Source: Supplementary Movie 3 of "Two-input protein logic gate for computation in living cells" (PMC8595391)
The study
The authors insert switchable domains into focal adhesion kinase (FAK), a kinase found in focal adhesions, and test how switching it affects cultured cells. Ch-FAK carries a uniRapR domain in its kinase domain and is designed to be turned on by the drug rapamycin.

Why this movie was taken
It is the rapamycin-treated half of a migration test; a companion movie shows untreated cells. MDA-MB-231 human breast cancer cells transfected with Ch-FAK sit on a polyacrylamide gel (G′ 8.6 kPa) printed with fluorescently labelled collagen type-1 lines that mimic matrix fibres. Left panel: the cells, in greyscale transmitted light; transfected and untransfected cells cannot be told apart here. Right panel: the collagen pattern, a lattice of narrow, vertically elongated diamonds. 10x objective, 37 °C, 5% CO2. The printed clock runs from 00:00:00 to 07:40:22 (h:min:s) over 171 frames, about 2.7 min apart if evenly spaced. A scale bar is drawn but its length is not given; the rapamycin dose for this movie is not stated.

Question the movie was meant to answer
How do rapamycin-treated cells move and what shapes do they take on the collagen pattern over several hours?

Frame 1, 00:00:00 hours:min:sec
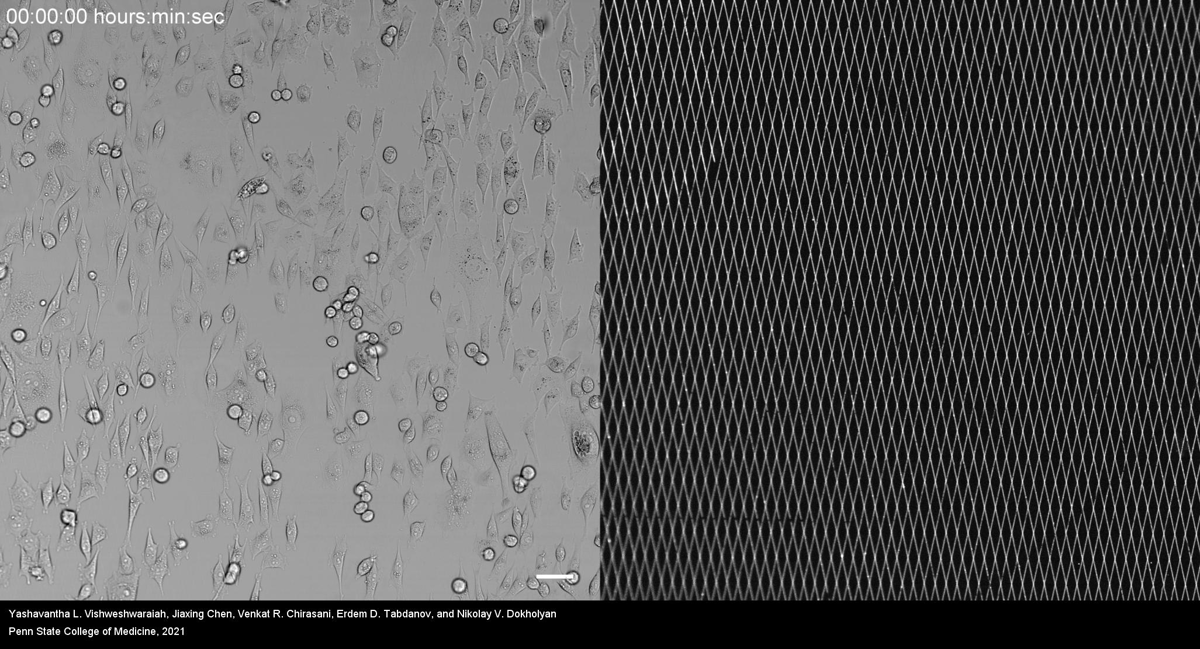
These breast cancer cells grip printed collagen through integrins, which cluster into focal adhesions linked to actomyosin. In adherent cells generally, FAK at these sites autophosphorylates, recruits Src and promotes adhesion turnover, so the front can protrude while older grips release. The inserted uniRapR domain is designed to keep Ch-FAK's kinase domain inactive until rapamycin stabilises it. The movie asks how cells behave with that switch on, although untransfected neighbours are mixed in, endogenous FAK is probably still working, and rapamycin can also inhibit mTORC1.

At clock zero, most attached cells are already polarised by their matrix: they are spindles with tapered ends, lying along the long axis of the collagen diamonds. This fits contact guidance, in which adhesions form mainly on the adhesive lines and traction builds along them. A minority are broader and flatter, probably bridging several lines. Scattered round, refractile cells, some clumped near the middle of the field, have little visible spreading; they could be incompletely attached, in mitosis or dying, and one frame cannot separate these. Alignment at the start cannot be credited to FAK activation, since the pattern alone could produce it and the time of drug addition is not given. Motility cannot yet be judged.

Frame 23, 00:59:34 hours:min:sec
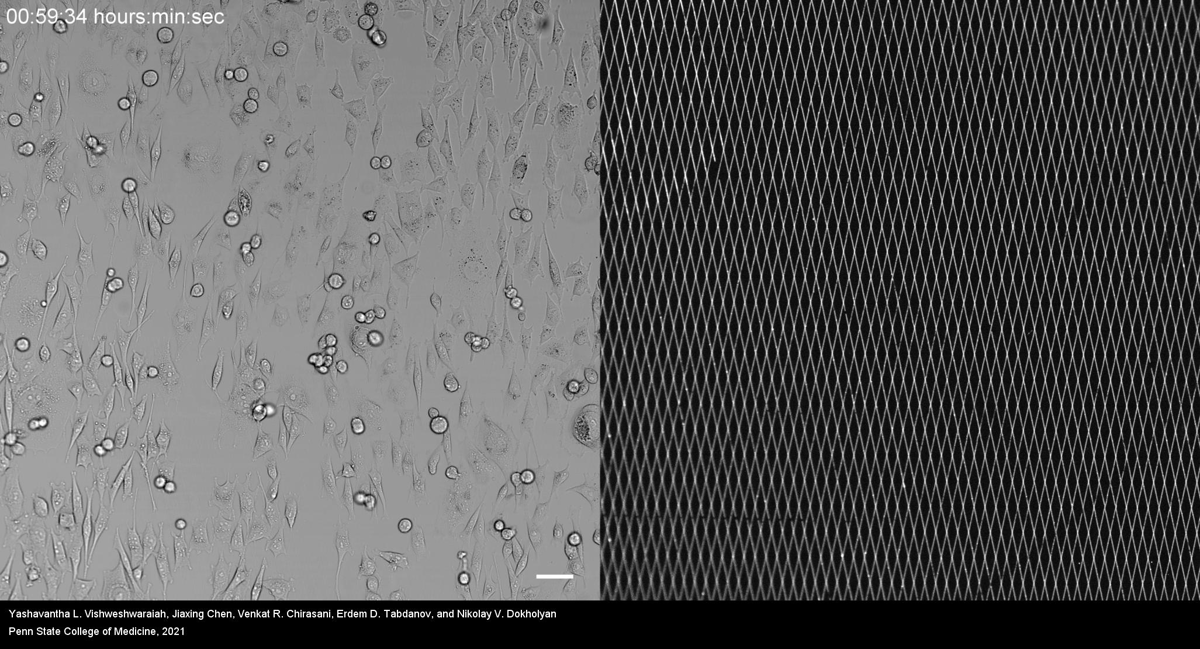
Many cells are dividing while their neighbours remodel their grips within a population aligned to the collagen diamonds. At least six large, smooth round cells elongate, furrow and become touching doublets in this first hour (about 0:10, 0:32, 0:34, 0:38, 0:57 and 0:59), the sequence of anaphase and cytokinesis. Some pairs form across the diamonds and others along them. In other cells, CDK1–cyclin B1 dismantles focal adhesions at mitotic entry (PMC9106588), so much of the rounding here is probably cell-cycle control of adhesion. A large cell newly rounded by about 19 minutes has not yet divided.

Below and to the right of the central clump, one wedge-shaped cell draws its long trailing process out thin, then loses it between about 20 and 40 minutes as its body broadens into a fan; rear adhesions probably released under actomyosin tension. Beside the clump, a granular tapered cell, with a round cell resting on it from the start, retracts its tail within about 11 minutes and becomes disc-like. The clump tightens, through contact or passive drift.

Spindles shift along the diamonds with no common direction, and nothing yet distinguishes Ch-FAK activation.

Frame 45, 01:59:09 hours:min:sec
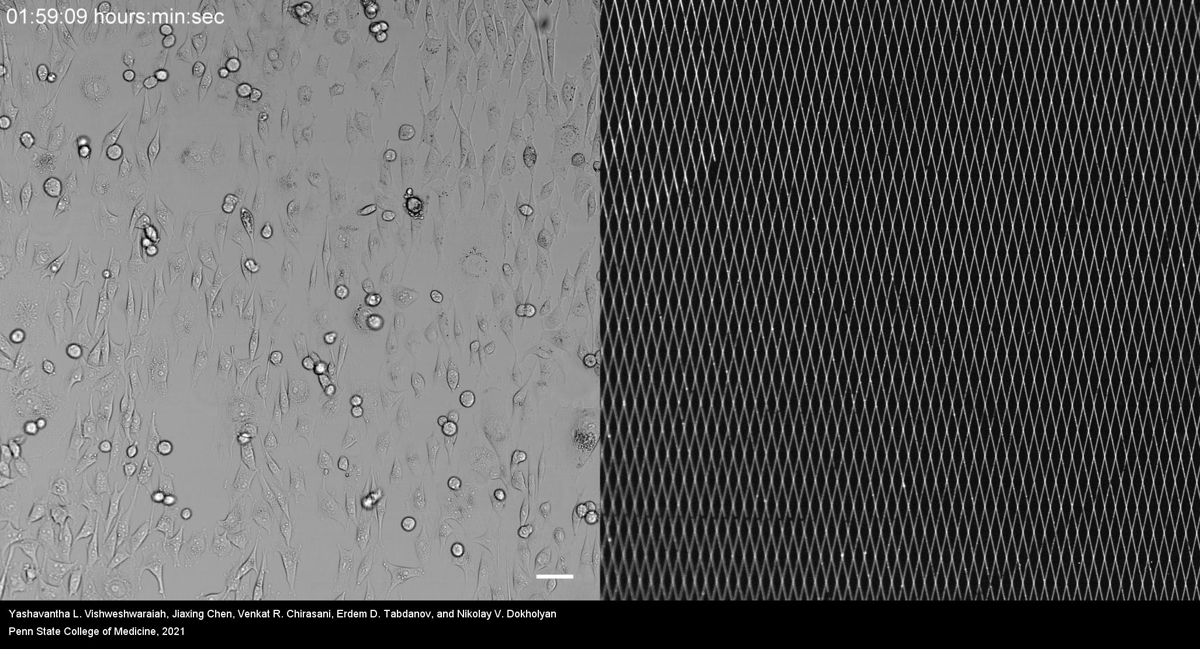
Cells continue to divide, and weakly attached ones exchange cell-cell contacts for substrate grip, while the spindles stay aligned with the collagen diamonds. At least seven more round cells split into doublets in this hour. The large round cell lower right of the clump is one of them: about 70 minutes after rounding it elongates by 1:27 and is two bodies by 1:32, beside a smaller neighbour that was already touching it. Several cells show a straight bar across the middle before they lengthen, which fits chromosomes gathered at a metaphase plate.

The central clump's tightening was temporary: it loosens from about 90 minutes, draws into a chain along the pattern's long axis and is a smaller, open group by two hours. To its right, a compact round cluster loses its refractility between about 78 and 89 minutes as its cells flatten and separate, probably by forming new integrin adhesions. Some round cells were therefore viable and slow to spread.

Above the clump, a cell becomes ragged and then contracts into a dark, blebbed ball by 100 minutes, more suggestive of injury or death than of mitosis.

Because spreading, division and guided movement coexist, no uniform response to Ch-FAK activation is evident.

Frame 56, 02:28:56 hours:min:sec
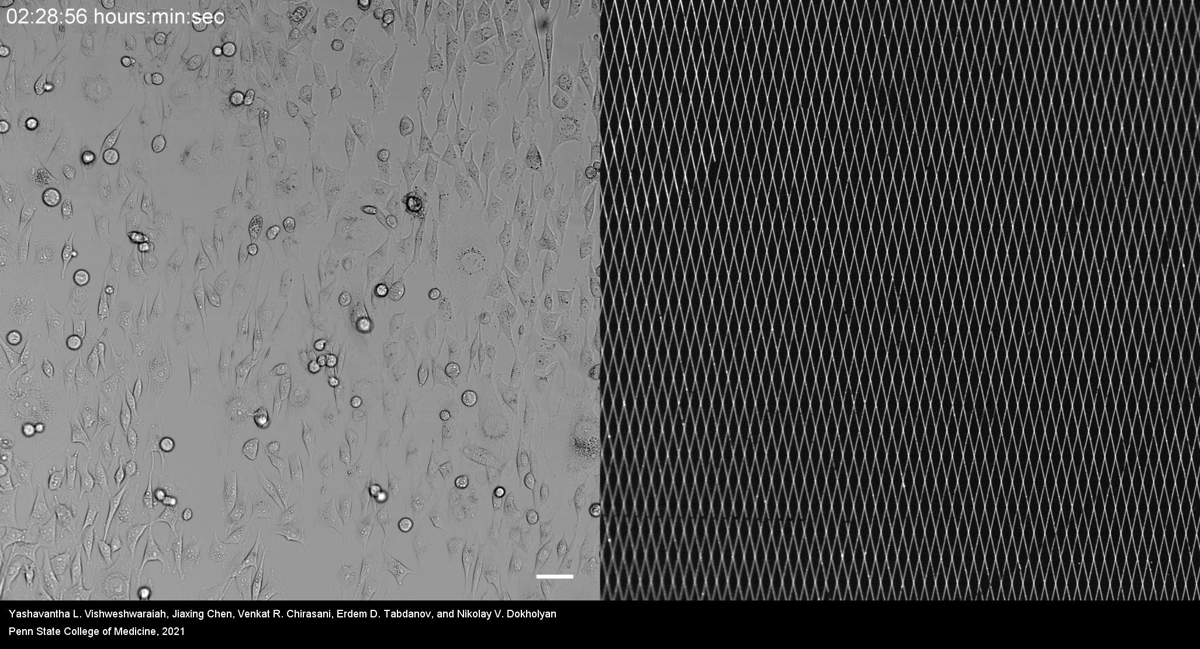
Individual cells are now rounding up and re-gripping on different timescales, while their neighbours remain stretched along the collagen diamonds. At lower left, a spindle snaps into a compact, refractile ball between 2:07 and 2:10, stays round until about 2:20 and is a spindle again by 2:26. So brief a rounding, without division, suggests adhesion release and recovery rather than mitosis. Further up, a tapered cell rounds between 2:10 and 2:15 and stays large and round, a better mitotic candidate, though no division is visible.

Below and left of the central clump, a wedge-shaped cell loses its long process and shortens into a shield after about 2:18, through mitotic entry or because actomyosin tension pulls weakened grips free. Just above it, a ragged, granular cell contracts with an attached round body into a compact mass, perhaps through injury. The blebbed ball higher up has not recovered.

The clump's cells rearrange without spreading. Sharper-looking cells on the right may reflect focus drift, so they are not evidence of Ch-FAK-driven spreading.

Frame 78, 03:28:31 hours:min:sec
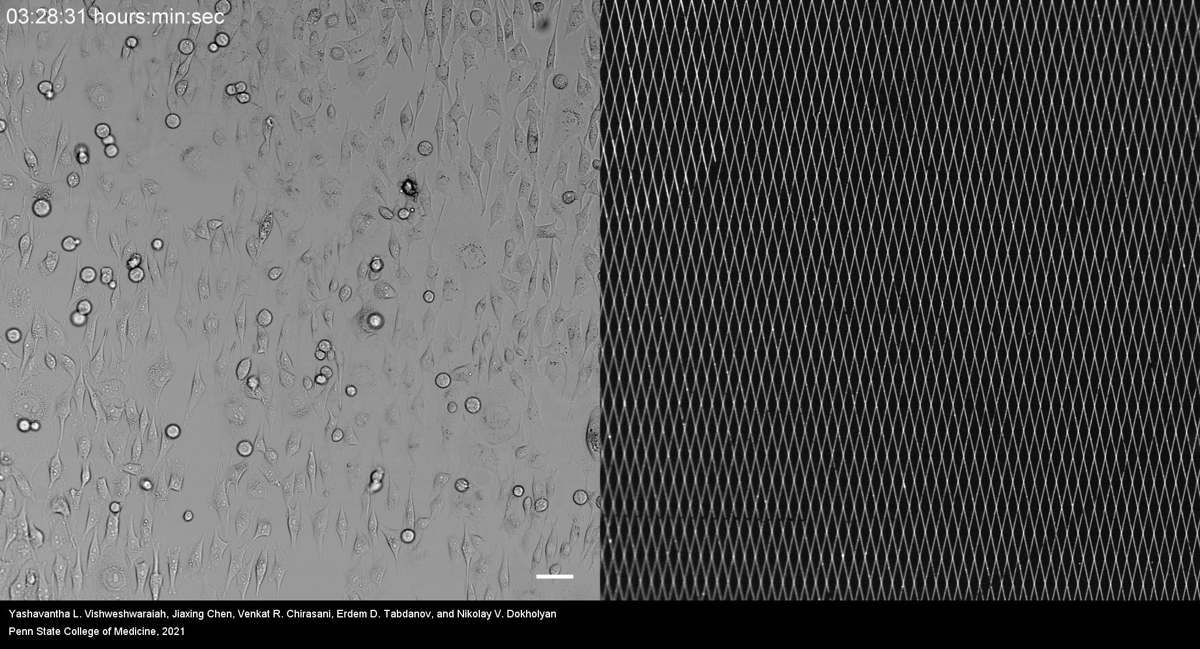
Cells are loosening and remaking their grips in both directions, and a few are dividing, while the attached population stays aligned with the collagen diamonds. At upper left, a large round cell splits at about 2:50 beside a smaller neighbour. Another, round for about 90 minutes and touching a second round cell, lengthens and splits along the diamonds at about 3:05. The shield-shaped cell below and left of the clump rounds completely by 2:48 and stays round for 40 minutes, so its earlier shortening was probably mitotic entry; no division is visible yet.

Conversely, a granular oval cell at upper left of the clump draws out into a long spindle, probably as adhesions lengthen along the lines. A cell beside a refractile neighbour above the clump flattens by 2:58, rounds by 3:09 and has flattened again by 3:17, too brief for a typical mitosis.

The compact mass I suggested was injured climbs steadily along the pattern's long axis, which weakens that reading, although an attached neighbour could be carrying it. The dark blebbed ball still shows no recovery. The clump re-forms a chain along the same axis without spreading.

This variety remains compatible with mixed transfection, but does not isolate a Ch-FAK effect.

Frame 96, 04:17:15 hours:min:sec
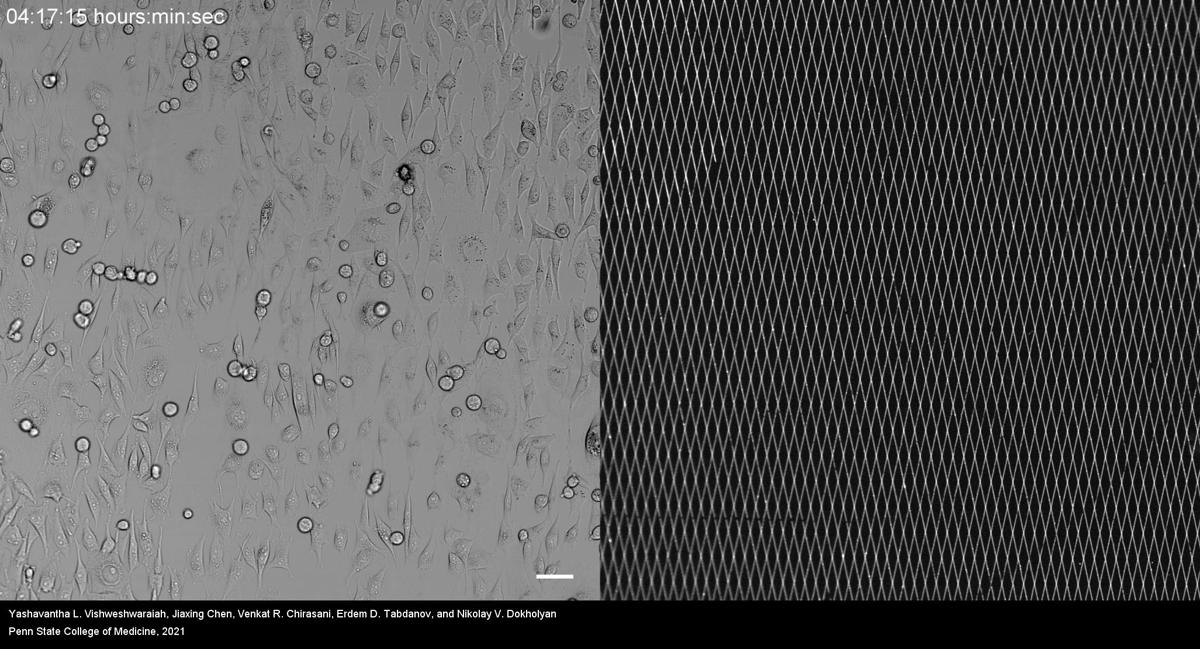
Rounded cells keep completing mitosis: at least four split into doublets in this interval. At upper left, a large, smooth, round cell elongates by 3:52, furrows at about 3:56 and stays a doublet, fitting actomyosin-ring cytokinesis; the pair lies nearly across the collagen diamonds. Another, round since 2:15, splits at about 3:42. Both waited roughly 85 minutes between rounding and division, so the round cell that the shield-shaped one became, still single after about 90 minutes, remains a plausible mitosis. At the left edge, a long-rounded cell instead buckles from 3:55 and breaks into three unequal bodies by 4:06, perhaps a multipolar division; about 35% of MDA-MB-231 cells carry extra centrosomes (PMC12121739). Blebbing is the alternative.

Left of centre, separate round cells join by 3:52 into a row across the pattern, probably held by cell-cell contacts rather than guided by collagen. Left of the central clump, an oval cell touches a granular neighbour by 3:44 and rounds by 3:52; contact may have helped loosen its grip, or the timing is coincidental.

Attached spindles remain aligned, and the blebbed ball does not recover. Division and rounding here need no Ch-FAK effect.

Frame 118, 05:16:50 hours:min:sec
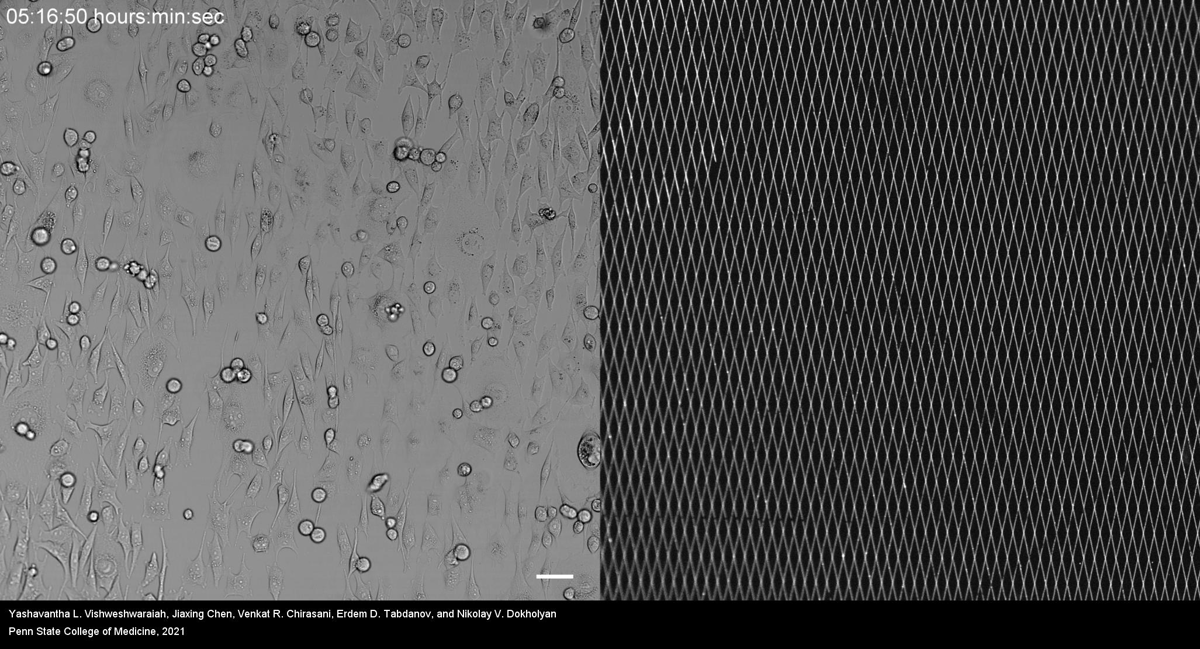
Rounded cells are meeting two opposite fates, division and death, while the spindles remain aligned with the collagen diamonds. At least eight divide in this hour. Near the blebbed ball, a large round cell elongates by 4:28 and is a doublet by 4:33. Toward the lower right, one that has been round since about 2:00 splits along the pattern at 4:41; the pair turns across it by 5:06, so weakly gripping daughters can reorient. The cell that was once shield-shaped, round for about 2.5 hours, furrows across the pattern at 5:14–5:17, confirming that its rounding was mitotic. Such long rounding suggests delayed metaphase in some cells.

Elsewhere, a round cell resting on a spread cell at right turns granular by 4:36 and breaks into blebs by 4:44. A second, which has rested on the granular spread cell since the first frame, stays smooth until 5:08 and is a knot of small bodies by 5:11. Such abrupt blebbing suggests apoptosis, in which caspase-cleaved ROCK1 drives actomyosin contraction (PMC8087448). The old blebbed ball swells from 4:58 and bulges a pale blister, probably secondary necrosis as its membrane fails.

The row across the pattern breaks up. Neither death nor division can be assigned to Ch-FAK.

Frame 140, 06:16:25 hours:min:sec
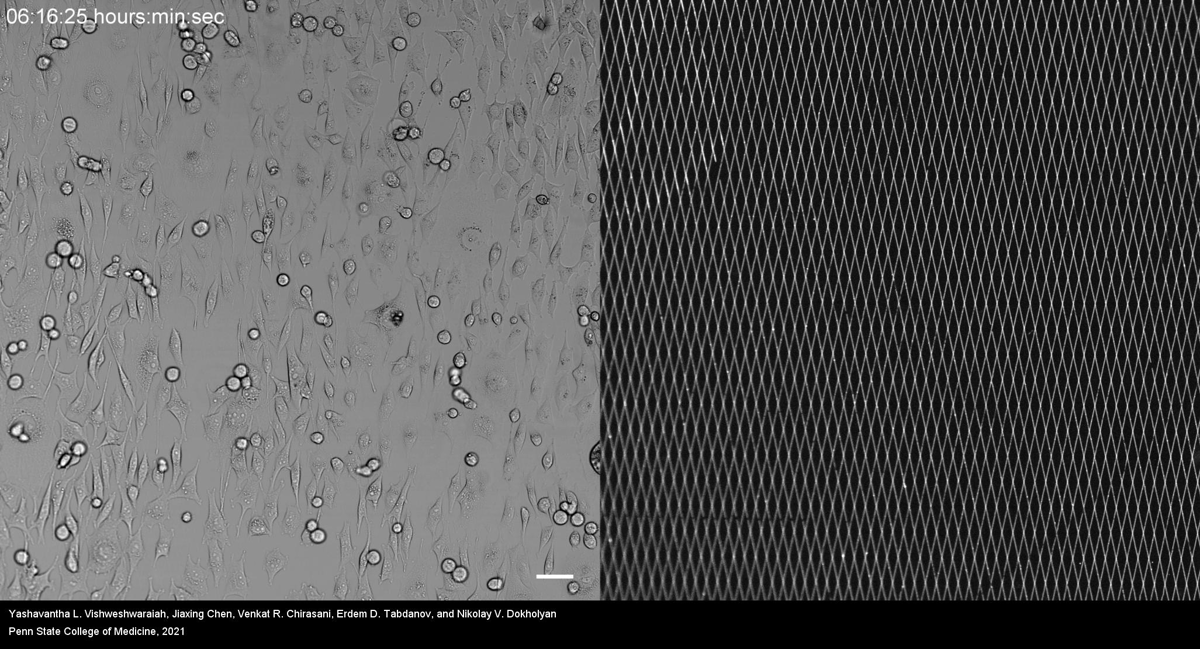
Dying cells are condensing or bursting while living ones divide and change grip beside them, still within a population aligned to the collagen diamonds. The knot of apoptotic bodies on the granular spread cell draws into a dark, compact mass by about 5:36 and does not recover, and the blebbed cell at right also shrinks. Because the victim already rested on that neighbour hours before dying, their contact alone is not evidence of recruitment or engulfment. Below the old blebbed ball, a refractile round cell loses its sharp rim from 5:57, swells a pale blister and is left as a shrunken granular body, which looks like membrane failure rather than spreading.

Left of the dark mass, a tapered cell rounds between 5:36 and 5:41 and stays round, through mitotic entry or adhesion release. At the right edge, a large round cell with a bar across it furrows at about 5:20, and at least two others become doublets by 5:40 and 6:16.

Lower right of the dark mass, two rounded groups stack and lose their outlines from about 5:35, then join by 6:16 into a chain along the pattern's long axis; one of their large cells may have divided end-on. No response attributable to Ch-FAK stands out.

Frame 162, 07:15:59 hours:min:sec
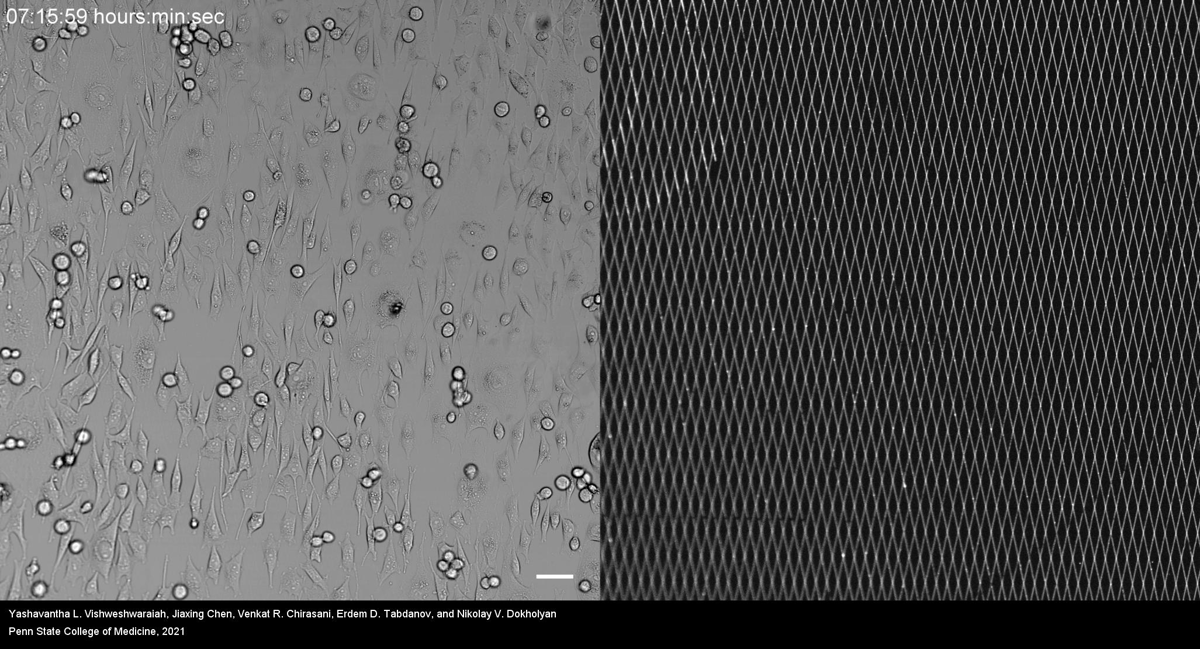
Rounded cells are still completing division late in the movie, at least six in this hour. At the lower edge, a round cell splits across the pattern at about 6:19. Left of it, a large smooth cell elongates by 7:05, furrows straight across the pattern and is a pair by 7:13. Between them, a touching pair of round cells becomes a rosette of four because each divides in turn, one at about 6:28 and the other at about 7:10. At upper left, two more cells with a bar across them for over half an hour split obliquely at 6:22 and 6:52, as expected if the bar is a metaphase plate. MDA-MB-231 growth is reported to be insensitive to rapamycin (PMC5698404), so continuing mitosis under the drug is not surprising.

Left of the dark apoptotic mass, the tapered cell that rounded earlier is still single after about 95 minutes; since other cells here stay round longer than that before dividing, mitosis and adhesion loss both remain open. The mass stays compact against its granular neighbour, which draws into a more disc-like shape; engulfment is still unproven.

Spindles remain aligned with the collagen diamonds, with no population-wide shape change to credit to Ch-FAK.

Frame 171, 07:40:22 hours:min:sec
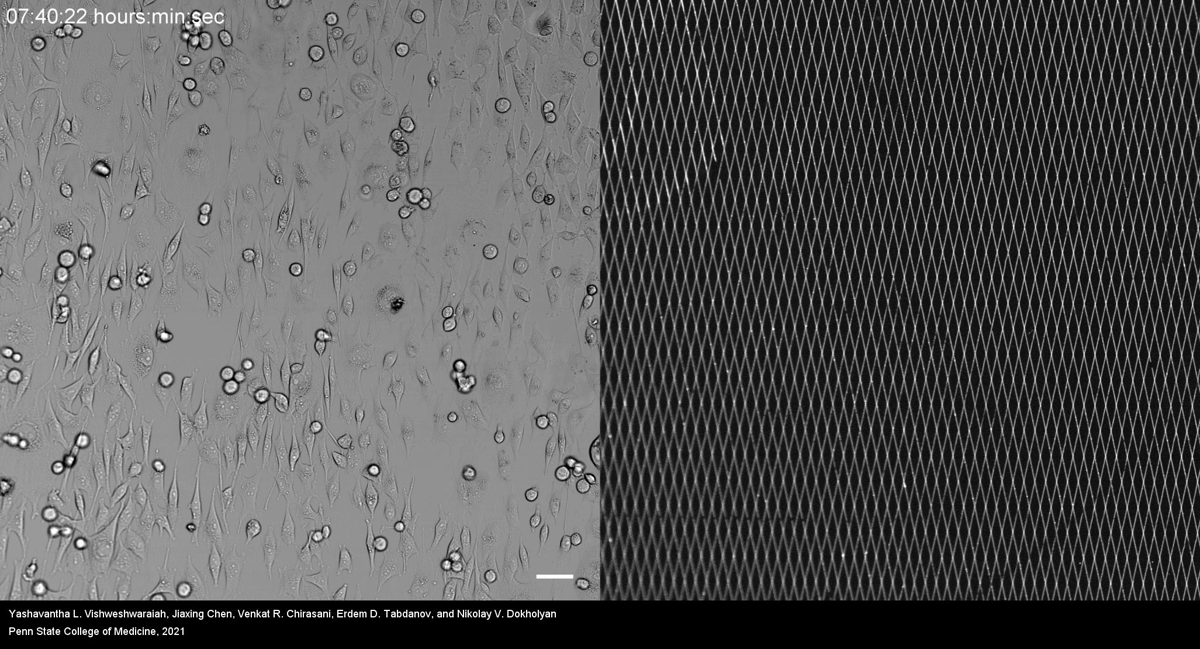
Weakly attached cells are joining through cell-cell contact and at least one more divides, while the spindles keep their collagen grip and alignment to the end. At lower left, a round cell elongates at 7:29 and furrows across the pattern by 7:34. Above and right of the dark apoptotic mass, two small round cells and a large one with a small neighbour meet by 7:29 and stay together. Below and right of the mass, the chain bunches into a tighter clump, and two round cells above it come into contact. With little traction on the lines, such cells probably move by contact, drift or being carried.

Below and left of that clump, a group of two or more round bodies becomes one refractile body with a crescent beside it by 7:29. Stacking or flattening could explain this, and cell-in-cell entry is unproven. Such merging is a warning that doublets count as divisions only when the elongation and furrow are seen.

The apoptotic mass persists beside its disc-like neighbour. Over 7.7 hours, treated cells show guided spindles alongside rounding, many divisions and some deaths, but no uniform switch; attributing any of it to Ch-FAK needs matched untreated cells and identified transfected ones.

